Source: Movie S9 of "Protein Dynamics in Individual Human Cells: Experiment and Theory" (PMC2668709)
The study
The authors film clones of the human lung cancer line H1299, each with one protein tagged with yellow fluorescent protein (EYFP) at its own chromosomal locus and under its native regulation. They measure the level of the tagged protein in single cells over time and compare it with simple models of transcription and translation.

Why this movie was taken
It is part of the basic description of the clone in which anillin (ANLN), an actin-bundling protein involved in cytokinesis, is tagged in one allele. Single panel: EYFP-anillin fluorescence (shown green) overlaid on the grey transmitted-light image. The cells also carry a red mCherry label used for segmentation, which is not part of this overlay. No drug treatment is mentioned for this movie. 20× objective; no scale bar or clock is visible in the frames supplied. The caption gives one frame per 20 min and a 46 h duration, but the file has 275 frames, which does not fit both, so the real time per frame is uncertain.

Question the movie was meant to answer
Where in the cell is tagged anillin, and how, if at all, do its amount and location change over time as cells grow and divide?

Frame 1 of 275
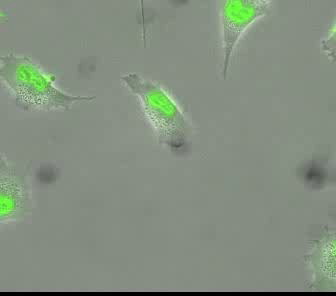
These H1299 lung cancer cells are all in interphase, holding most of their EYFP-anillin inside the nucleus and away from the actin cortex where it does its work. Every cell whose body can be seen is flat and spread, with none rounded for mitosis; several taper into thin processes, probably retraction tails of crawling cells, and granular organelles crowd the cytoplasm beside the nucleus. The tagged protein fills each visible nucleus except for darker patches, probably nucleoli, while the cytoplasm carries only a faint signal, some of which could be autofluorescence.

Anillin links actin, myosin II, septins and RhoA. In other human cells, nuclear import sequesters it during interphase; nuclear envelope breakdown releases it to the cortex, and RhoA signalling concentrates it at the cleavage furrow and then the midbody. Its level typically climbs toward mitosis and falls afterwards, when APC/C-Cdh1 targets it for destruction.

Because the tag sits in one native allele, brightness should follow the balance of natural synthesis and degradation. Following the cells through division will test whether anillin's amount and location cycle here too. Nuclear brightness differs modestly between cells, perhaps reflecting cell-cycle stage, but one frame cannot establish that.

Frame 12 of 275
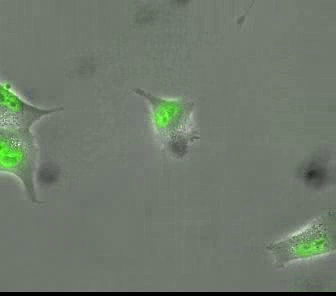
The cells crawl and reshape while staying in interphase, and anillin stays locked in the nucleus throughout. The middle cell appears to repolarise: it is long and narrow until about frame 8, pushes out small protrusions along one flank, then quickly draws in its long front end, leaving only a thin process there by frame 12. Its nucleus becomes rounder as the body shortens, probably because actomyosin tension has been redistributed. This is not mitotic rounding, since anillin has neither spread through the cell nor moved to the cortex.

The two neighbours at the left edge migrate until their margins meet. Both draw out a thin process behind them, which supports the retraction-tail reading. Sharper round gaps in several nuclei fit nucleoli that exclude anillin.

The middle cell neither gains nor loses much anillin: the total fluorescence of its nucleus is about the same at frame 12 as at frame 1. The darkening around frame 10 is in the transmitted light only. The lower left-hand neighbour has the brightest nucleus of those in view, as expected for a cell late in its cycle, though brightness alone does not prove its stage.

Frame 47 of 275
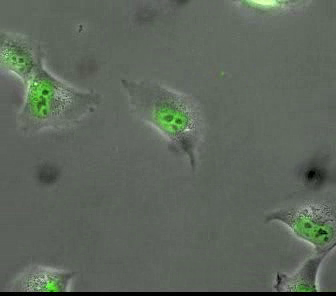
Anillin now leaves the nucleus as a cell divides. The lower of the two left-hand neighbours keeps its bright nuclear store through frame 17; by frame 18 it has rounded and anillin fills the visible body with a brighter margin, as expected when nuclear envelope breakdown lets it reach the cortex. It divides partly out of view. From frame 25 what is probably one daughter re-spreads into the field, and by frames 28 to 31 a thin strand, probably the intercellular bridge to its sister, carries small bright anillin puncta. They suggest that anillin remains in the bridge, as it does in other human cells [PMC3909275].

This daughter moves beside its undivided neighbour. Its anillin already concentrates in a nucleus by frames 29 to 30, and through frames 35 to 47 that nucleus stays clearly weaker than the neighbour's in the same images. Partitioning between daughters would lower the amount, and APC/C-dependent degradation may add to it.

The middle cell reverses polarity without dividing: its long tail gives way to a broad lamella and a new tail forms opposite, with anillin still nuclear. A bright cell entering at the top carries anillin outside the nucleus, so it may be mitotic or newly divided.

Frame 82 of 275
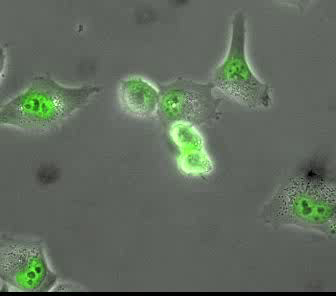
The middle cell now divides, sending its anillin from the nucleus to the furrow. It keeps the store nuclear through frame 76, although its nucleoli blur as it contracts and its cytoplasmic signal rises. At frame 77 the store spills out, briefly brightest along part of the margin, and by frames 79 to 80 it fills the sphere evenly, as expected after nuclear envelope breakdown. At frame 81 anillin gathers in a broad band across the equator between two forming daughters, and by frame 82 the band is a compact bright spot where they meet. The band is present in fluorescence alone, so it is recruitment to the furrow, consistent with the RhoA-guided equatorial enrichment known in other human cells [PMC9683116]; the bright outer rim is mostly transmitted-light halo. Whole-cell signal climbs by about a quarter before rounding and then holds steady through cleavage, so the protein is relocated rather than newly made or destroyed.

The presumed daughter on the left stays dimmer than its undivided neighbour through frame 76, as expected if G1 cells hold little anillin. A domed cell crawls in from the top at frames 69 to 70 and already carries two adjoining, moderately labelled nuclei. The earlier bright arrival shows moderate nuclear anillin by frame 82, perhaps after a division outside the field.

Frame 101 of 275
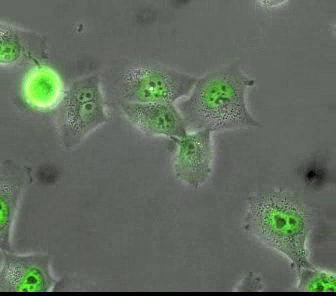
The two daughters leave division and rebuild nuclei that lose anillin, while another cell carries its anillin into mitosis. The upper daughter spreads by frame 88 and holds a distinct nucleus by about frame 91; its sister stays domed until about frame 98. A dark, narrow connection persists between them, possibly the intercellular bridge. Their combined signal holds until about frame 89 and then starts to fall, and by frame 101 one sister's nucleus has dimmed by almost a third since frame 94. A fall in whole-cell signal cannot come from flattening, which only spreads the same light, so it favours degradation; anillin is a known APC/C target [PMC7296215].

The brightly labelled left-hand cell contracts from frame 88 but keeps anillin nuclear until about frame 97; by frame 98 the store has filled a rounding cell, which is still a sphere without a furrow at frame 101.

The dim rounded cell between them flattens to show two nuclei within one outline, and both lose more than half of their anillin between frames 79 and 101. Clearance like that of new daughters suggests that this cell also left mitosis recently, probably without completing cytokinesis, although that happened out of view.

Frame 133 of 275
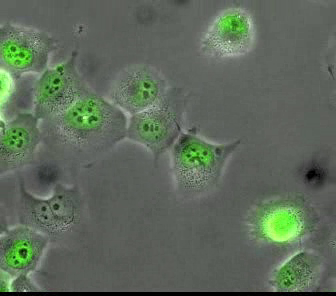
The left-hand mitotic cell divides, and its daughters gather anillin back into their nuclei while clearing it from the cytoplasm. The sphere of frame 101 is already two bright, abutting daughters at frame 102; re-sorting is slower. Nuclei stand out by frames 108 to 110 in still-labelled cytoplasm, nucleoli follow, and the cytoplasm is much clearer by frames 128 to 133. Import explains the nuclear signal, but the nuclei do not brighten as the cytoplasm fades, so anillin is probably also being degraded.

The middle cell's daughters reach their lowest nuclear signal around frames 110 to 122, about 30 to 40 frames after cleavage, and are brighter by frame 133. Other nuclei also brighten by about a fifth around then, so only part of that rise may be new protein. They remain dimmer than both flanking neighbours. The binucleate cell shows no such upturn and fades almost to background, which fits continued clearance without resynthesis.

The lower-right cell contracts from frame 106 and by frame 133 shows a smooth, intense centre without visible nucleoli. Fluorescence alone shows a distinct nucleus with anillin also rising along the margin, so it is probably approaching mitosis with its envelope still intact.

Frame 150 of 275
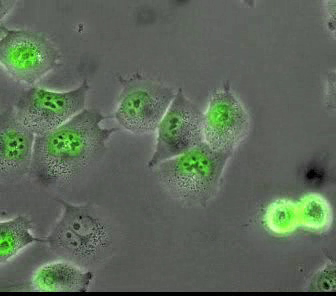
The lower-right cell completes the mitosis it was approaching at frame 133, using the anillin it had stored in its nucleus. It withdraws its spread margin between frames 133 and 141, leaving short fibres that probably still anchor it. A nucleus remains visible inside rising cytoplasmic and marginal anillin until about frame 139; by frame 143 the label fills a sphere, consistent with nuclear envelope breakdown. The sphere lasts through frame 149 and is two daughters at frame 150, so cleavage is far quicker than rounding. A bright equatorial band of anillin lies between them in fluorescence alone, as expected for furrow recruitment. Whole-cell signal does not fall through cleavage, so the protein is kept until its work is done.

The middle cell's daughters have begun to reaccumulate anillin. By frame 150 their nuclei are roughly one and a half times as bright as at their minimum near frame 120, more than the brightening shared by other nuclei. The binucleate cell stays near background.

The top cell crawls into contact with the group; its blurred nucleus reflects a domed body. The upper-left cell's nuclear edge softens in the overlay by frame 150, but its anillin is still nuclear, perhaps an early approach to mitosis.

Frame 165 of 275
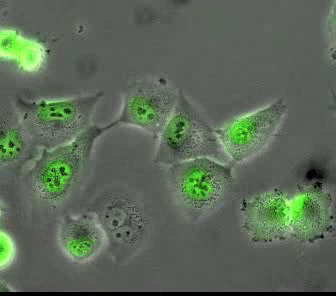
The upper-left cell confirms the approach to mitosis suspected at frame 150, while the lower-right daughters leave it. The upper-left cell withdraws its margin from frame 153 onto thin retraction fibres, keeps anillin nuclear through frame 157 and is a sphere filled with anillin from frame 158, as expected once the nuclear envelope breaks down. It is two daughters at frame 163 with label concentrated between them, so cleavage again takes less time than rounding.

The lower-right daughters re-spread from about frame 155 with dark, ruffled or blebbing edges, probably actin-driven. Their anillin re-enters nuclei that stand out by frames 162 to 163; these lie close to the division plane, which is why the signal is strongest on the sides facing each other. The cells look much dimmer by frame 165, yet their combined signal has fallen by less than a tenth from its plateau, so spreading explains most of the dimming so far and net loss is only beginning.

The top cell flattens, revealing nucleoli, and extends away from the group with anillin still nuclear. At the left edge another bright cell rounds, probably for mitosis. The binucleate cell remains near background.

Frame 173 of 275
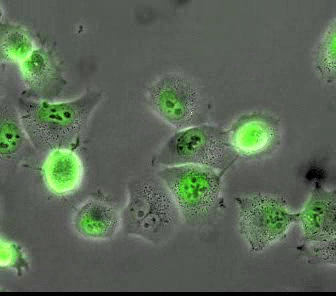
Another left-hand cell enters mitosis, releasing its stored anillin abruptly. Nucleoli still mark the nucleus at frame 169 as the cell lets go of its long process. Its margin contracts at frame 170 and anillin is still nuclear at frame 171; by frame 172 it fills a sphere held by retraction fibres, with a patchy brighter margin that fits brief cortical recruitment. By frame 173 the label is even across the sphere. The dim centre in the overlay is absent from the fluorescence and comes from the transmitted light, perhaps from condensed chromosomes.

The lower-right daughters' nuclei show nucleoli while a narrow, anillin-labelled bridge still links them. Flattening no longer explains their dimming, because the whole-cell signal of one daughter is falling too, by about a tenth between frames 166 and 172, which favours degradation. The upper-left daughters follow, flattening and regaining nuclei by frame 173 as their signal weakens.

The right-hand elongated cell rounds and loses visible nucleoli in the overlay, perhaps entering mitosis, but its anillin is still nuclear within a spread fringe, so the envelope has not yet broken down.

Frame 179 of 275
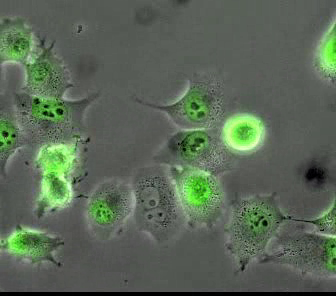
The left-hand mitotic cell goes through anaphase and cleavage while anillin remains abundant, so its destruction must come mostly after the furrow has done its work. The sphere holds through frame 175. At frame 176 anillin gathers in an equatorial band before the cell pinches, flanked by two faint transverse bands that are probably separating chromosome sets; by frame 177 two daughters meet at a bright, narrowing spot of anillin. Their total signal is as high at frame 179 as in the sphere, even as they begin re-spreading with ruffled edges.

The right-hand cell resolves the doubt at frame 173: it keeps a spread fringe and a labelled nucleus through frame 176, then rounds fully. By frame 178 anillin has left the nucleus and brightens the margin, and at frame 179 it fills the sphere.

The upper-left daughters flatten and dim further. The lower-right daughters move apart, drawing their bridge into a thin thread. Small anillin puncta sit on that thread from about frame 174, with one bright focus near one end by frames 178 to 179, probably midbody or bridge anillin; abscission is not evident. The cell beside the still-dim binucleate one domes and its nucleoli blur, but its anillin remains nuclear.

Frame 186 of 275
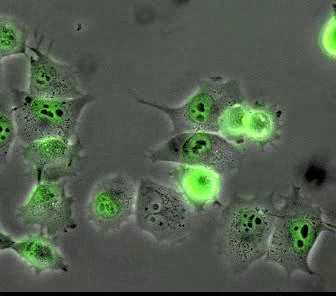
Two divisions show anillin leaving its cytokinetic state in sequence, while a third cell prepares for the same cycle. The right-hand mitotic cell is still a sphere at frame 180. At frame 181 it is pinched across a broad equatorial band of anillin, which narrows to a bright bridge-like spot by frames 182 to 184; the furrow therefore starts within one frame and closes over the next few. The daughters then ruffle, re-spread and dim by frame 186.

The left-hand daughters are further along: they flatten from frame 183, draw out a dark bridge and have anillin-labelled nuclei by frames 182 to 185, while their cytoplasm still holds anillin. Their combined whole-cell signal falls by about a sixth between frames 181 and 186. Neither import into the nucleus nor thinning would remove it, so degradation has probably begun. This bridge shows no clear anillin focus.

The cell beside the binucleate one contracts from frame 183 and is nearly spherical by frame 186. Its cytoplasmic and marginal anillin is rising, but a bright nucleus is still distinct, so it is on the verge of mitosis with its store not yet released. The binucleate cell remains near background, so it may have left the cycle.

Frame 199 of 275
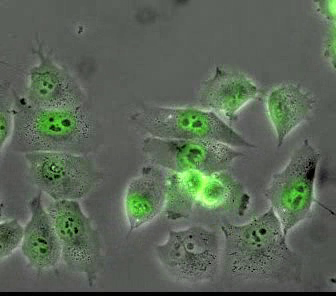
The cell beside the binucleate one confirms its mitosis, using its anillin for cleavage and keeping it high until the daughters begin to spread. Its store leaves the nucleus at about frame 188, with a brief bright margin. It is a sphere through frame 191 and two bright daughters at frame 192, with label concentrated between them. They remain rounded at frame 195, then push out thin, ruffled margins by frames 197 to 199 and begin to dim. A cell at the right edge, partly out of view, follows a similar schedule.

The right-hand daughters run about ten frames ahead: they flatten, and by frame 191 anillin is concentrated in two compact nuclei lying close to the division plane, within dimmer cytoplasm. The bright shared edge between them in the overlay has no matching fluorescence, so it is halo from thick cell margins, not furrow anillin. They pull apart from frame 197, carrying weaker but distinct nuclei.

The left-hand daughters now have distinct nucleoli and weaker nuclei than their undivided neighbour. One sister's nucleus has lost about a quarter of its brightness since frame 186, consistent with continued degradation in early G1.

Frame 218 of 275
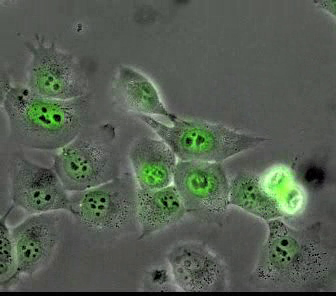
Anillin completes another round of release and clearance: one cell on the right takes its store into cytokinesis while the central daughters of the previous division lose theirs. The right-hand cell contracts at frame 212 and keeps anillin nuclear through frame 213; at frame 214 the store fills the rounding cell with a bright arc along its margin, then evens out by frame 215. At frame 218 two daughters share a brightly labelled junction that stands out in fluorescence alone, as expected for furrow recruitment; bar-like zones in the overlay probably mark segregated chromosomes.

The central daughters lose most of their brightness between frames 199 and 202 as they flatten, and anillin-rich nuclei are distinct by about frames 202 to 203. They draw out a dark bridge carrying small anillin puncta at frames 204 to 206 and a faint labelled thread to about frame 209, probably bridge or midbody anillin. Nucleoli sharpen by frames 205 to 212, and their nuclei end weaker than those of undivided neighbours, consistent with degradation.

The cell just left of them domes and brightens at frame 202, then re-flattens with its nucleus intact, showing that thickness alone can mimic approaching mitosis. The binucleate cell stays near background.

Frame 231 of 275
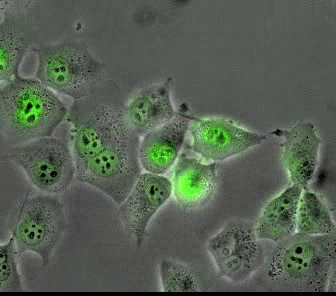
Anillin is being cleared after one division while another cell prepares to release its store. The right-hand daughters keep a bright spot of anillin at their junction through frames 219 to 221, then ruffle and dim by frame 222. By frames 225 to 226 they have spread and weak nuclei stand out in labelled cytoplasm; the bright line where they face each other is mostly halo.

The bright central cell contracts from about frame 227 and its cytoplasmic signal rises. By frame 231 it is a dome with an intense, smooth centre; fluorescence alone still shows a distinct nucleus, so it is approaching mitosis with its envelope intact.

Two left-hand cells lose the border between them: it is a thin line at frame 227 and gone by frame 228, and by frames 229 to 230 their nuclei abut and their granules mingle within one outline. Followed back, they are the sisters born when the left-hand cell cleaved at frame 177, so this is probably late cytokinetic regression, about 50 frames after the furrow formed, though fusion after abscission cannot be excluded. Their nuclear anillin fell to a minimum around frames 204 to 210 and has since begun to recover. The older binucleate cell stays near background.

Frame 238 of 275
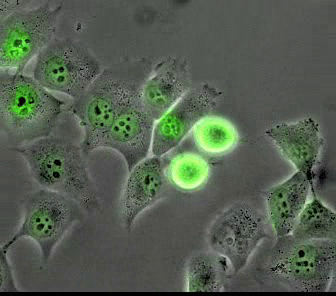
Two neighbouring cells enter mitosis almost together, each releasing its nuclear anillin store, and they are sisters: followed back, they are the daughters of the middle cell that cleaved at frame 81. Near-synchrony suggests that they inherited similar cell-cycle timing, although shared surroundings could contribute. Their nuclear anillin has risen about threefold since its minimum near frames 110 to 122, so one full cycle of loss and reaccumulation is seen in the same cells.

The central cell draws in its spread margin by frame 233 and is nearly round by frame 235, but its store is still concentrated centrally through frame 237 and fills the cell only at frame 238. The tapered cell rounds later, contracting onto a thin process, yet releases its store first, at frame 237. In both, the margin is briefly brightest and the label then evens out, fitting cortical recruitment after envelope breakdown; the dim centres in the overlay come from transmitted light. Neither has a furrow yet. The adjacent interphase cell keeps anillin nuclear, so release is specific to each cell's cycle stage.

The paired left-hand nuclei shift slightly apart without a border reappearing, supporting one shared cytoplasm. Right-hand cells stay dim while the lower pair's nucleoli sharpen.

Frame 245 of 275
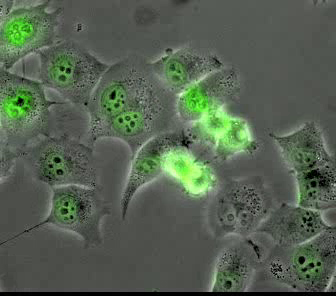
Both mitotic sisters now use their released anillin for cytokinesis, cleaving in the same frame although they had rounded a few frames apart. They remain spheres through frame 241, and at frame 242 each is a pair of daughters with anillin concentrated across its equator, 161 frames after their own mother cleaved. The bands narrow to bright spots at frames 243 to 245 that are visible in fluorescence alone, so they are furrow anillin rather than halo. From envelope breakdown to cleavage took four to five frames in each cell, much as in the other divisions seen here.

The upper daughters re-spread first, with ragged margins at frame 244 and patchier anillin by frame 245. The lower pair stays compact and only begins to ruffle or bleb, so exit timing differs between cells. Anillin remains high in all four daughters, with no clear nuclei rebuilt, which again places most of its loss after cleavage.

The adjacent interphase cell keeps its nuclear store. The left-hand paired nuclei remain together within one broad outline, further supporting shared cytoplasm, and the older binucleate cell stays near background.

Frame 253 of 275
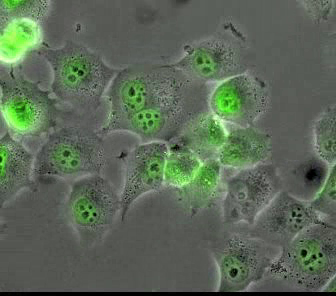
The four new daughters leave their cytokinetic state, move anillin back into nuclei and dim as they spread. The upper pair leads, fading from frame 248 and flattening by frame 250; a small bright focus between them at about frames 247 to 251 is probably bridge anillin. The lower pair stays bright and compact until then, and is spread and much dimmer by frame 252. Nuclei concentrating anillin are distinct in both pairs by frames 252 to 253, about ten frames after cleavage, before nucleoli can be seen, so import resumes while the cytoplasm is still labelled. Degradation probably adds to the thinning. The long bright lines where these cells touch have no matching fluorescence, so they are mostly halo.

The upper-left cell meanwhile goes through mitosis: its anillin is still nuclear at frame 248, fills a nearly round cell with a bright margin at frame 249, and the sphere held through frame 252 is two daughters at frame 253.

The left-hand cell below it domes and its nucleoli blur around frame 249, but its anillin stays nuclear, so it has not yet entered mitosis. The adjacent interphase cell keeps its nuclear store, and the older binucleate cell stays near background.

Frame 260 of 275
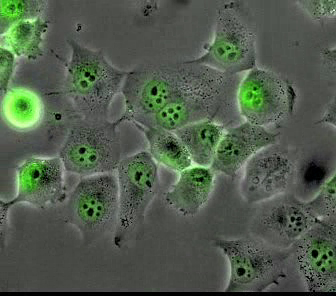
The left-hand cell resolves the doubt from frame 253 by entering mitosis, releasing its nuclear anillin throughout the cell. Its store is still nuclear at frame 256; at frame 257 it fills a rounded cell with a bright margin and labelled retraction fibres, and by frames 259 to 260 the sphere is smooth and brightly filled. The abrupt change fits nuclear envelope breakdown, with brief cortical recruitment. The dim centre in the overlay is not seen in the fluorescence. There is no furrow yet.

The upper-left daughters stay bright through frame 255, then spread ragged margins and fade by frames 259 to 260, again losing most of their brightness after cleavage. A small intense anillin spot remains where they meet at frames 257 to 259, probably the closing furrow or bridge.

The four central daughters now have clear nucleoli, visible from about frame 257, in nuclei weaker than the undivided neighbour's. These nuclei dim even as the cytoplasm clears, so import is not restoring the former store, consistent with degradation. Bright lines persist where these cells meet, mostly halo.

The abutting nuclei still share one outline, and the older binucleate cell stays near background.

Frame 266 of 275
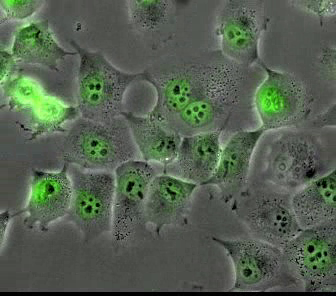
The left-hand cell completes cleavage with its anillin still abundant. It stays a sphere through frame 261 and is two daughters at frame 262, so the furrow again ingresses within about one frame, five frames after the store was released. The daughters stay rounded against each other until frame 264, then push out ragged, probably actin-driven margins at frames 265 to 266. The region between them remains strongly labelled in fluorescence alone, which fits lingering furrow anillin, and no clear nuclei have re-formed. Branched fibres beside the cell, probably remnants of its retraction fibres, also keep some anillin.

The visible upper-left daughter, one division ahead, is flatter and much dimmer, with a distinct nucleus by frame 266. The four central daughters flatten further, and the bright lines between them largely fade, as expected for halo. Their nuclei keep dimming and stay weaker than that of the undivided cell to their right, whose anillin remains nuclear.

The two abutting nuclei move together within one outline, consistent with shared cytoplasm, and are brighter than when they first met, so becoming binucleate has not stopped anillin from reaccumulating.

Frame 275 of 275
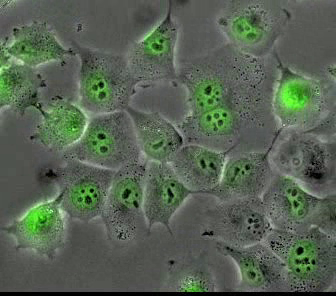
The left-hand daughters leave cytokinesis and lose most of their brightness, ending the movie with another clearance after cleavage. They pull apart by frame 269. The upper one flattens and dims by frame 271, while its sister stays domed and bright until about frame 273, then spreads; its nucleus already stands out in fluorescence by about frame 272 within labelled cytoplasm. The thin, dark bridge between them carries small anillin puncta at frames 271 to 275, so some anillin probably remains there after the broad junction signal has gone.

The four central daughters have clear nucleoli and nuclei that are still dimming, down by about a third to two-fifths since frame 256, so clearance continues and resynthesis is not evident yet. The bright undivided cell to their right loses visible nucleoli between frames 273 and 275, but its anillin is still nuclear; doming or approaching mitosis could explain this.

Across the movie, anillin is stored in interphase nuclei, released in mitosis, gathered at the furrow, retained through cleavage and reduced afterwards. The middle cell's daughters show the whole loop: their nuclear signal bottomed about 30 to 40 frames after birth and rose about threefold before they divided.

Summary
These H1299 cells store anillin in the interphase nucleus, away from the cortex, and release it for division. In frame 1 it fills nuclei except for probable nucleoli. Cells round with the store still nuclear, then release it within one or two frames, consistent with nuclear envelope breakdown: the middle cell at frame 77, the left-hand cell at 98, others at 158, 172, 178, 188, 214, 237, 238, 249 and 257. The margin is often briefly brightest, then the label evens out. Cleavage usually follows four to five frames later, and anillin gathers in an equatorial band that narrows to a spot between the daughters (frames 81 to 82, 176 to 177, 181 to 184, 242 to 245). Whole-cell signal holds through cleavage, then falls as daughters spread: one daughter of the frame 150 division had lost about half of its plateau signal by frame 188. Flattening cannot remove whole-cell signal, so degradation is likely; anillin is a known APC/C target [PMC7296215]. Labelled nuclei reappear about 6 to 11 frames after cleavage, and nucleoli sharpen later.

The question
Largely answered. Location: anillin is nuclear in interphase (frames 1, 133, 238), spread through rounded mitotic cells (79, 179, 239), concentrated at the furrow (81, 176, 218, 242), present as puncta on several bridges (28 to 31, 174 to 181, 204 to 209, 271 to 275), and nuclear again in spread daughters (133, 275). The companion fluorescence-only movie of this field shows the furrow bands and puncta without halo; most bright rims, bright lines between cells and dim mitotic centres in the overlay come from transmitted light.

Amount cycles. The middle cell's two daughters, born at frame 81, fall to a nuclear minimum around frames 110 to 122, rise about threefold by frame 234 and cleave together at frame 242. Part of the rise near frames 124 to 134 is shared by other nuclei, and the brightest cells saturate, so the size is approximate. If 46 h spans all 275 frames, each frame is 10 min: that cycle lasts about 27 h, and release to cleavage takes 40 to 50 min. At 20 min per frame the cycle would outlast the stated movie.

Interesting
1. One binucleate cell enters at frames 69 to 70 with two labelled nuclei, loses more than half of their anillin by frame 101, is near background by about frame 133 and never recovers, while neighbours divide. It probably left mitosis shortly before without cytokinesis, then stopped cycling; silencing of the tagged allele is possible. H1299 cells lack p53 [PMC2939045], so a p53-dependent tetraploid arrest is an unlikely cause. Staining for Ki-67, DNA content and total anillin would help.

2. Two sisters born at frame 177 lose the border between them at frame 228, about 50 frames after cleavage, and stay paired to the end. This fits late cytokinetic regression; fusion after abscission is less likely. Their nuclei reaccumulate anillin from about frame 210 onwards, including after they merge, so binucleation alone does not abolish it. A membrane marker would test the origin; photobleaching would test continuity.

3. The frame 81 sisters release anillin one frame apart and cleave together 161 frames later, suggesting that cell-cycle timing is inherited from the mother. This is one pair; scoring many sister and unrelated pairs would test it.

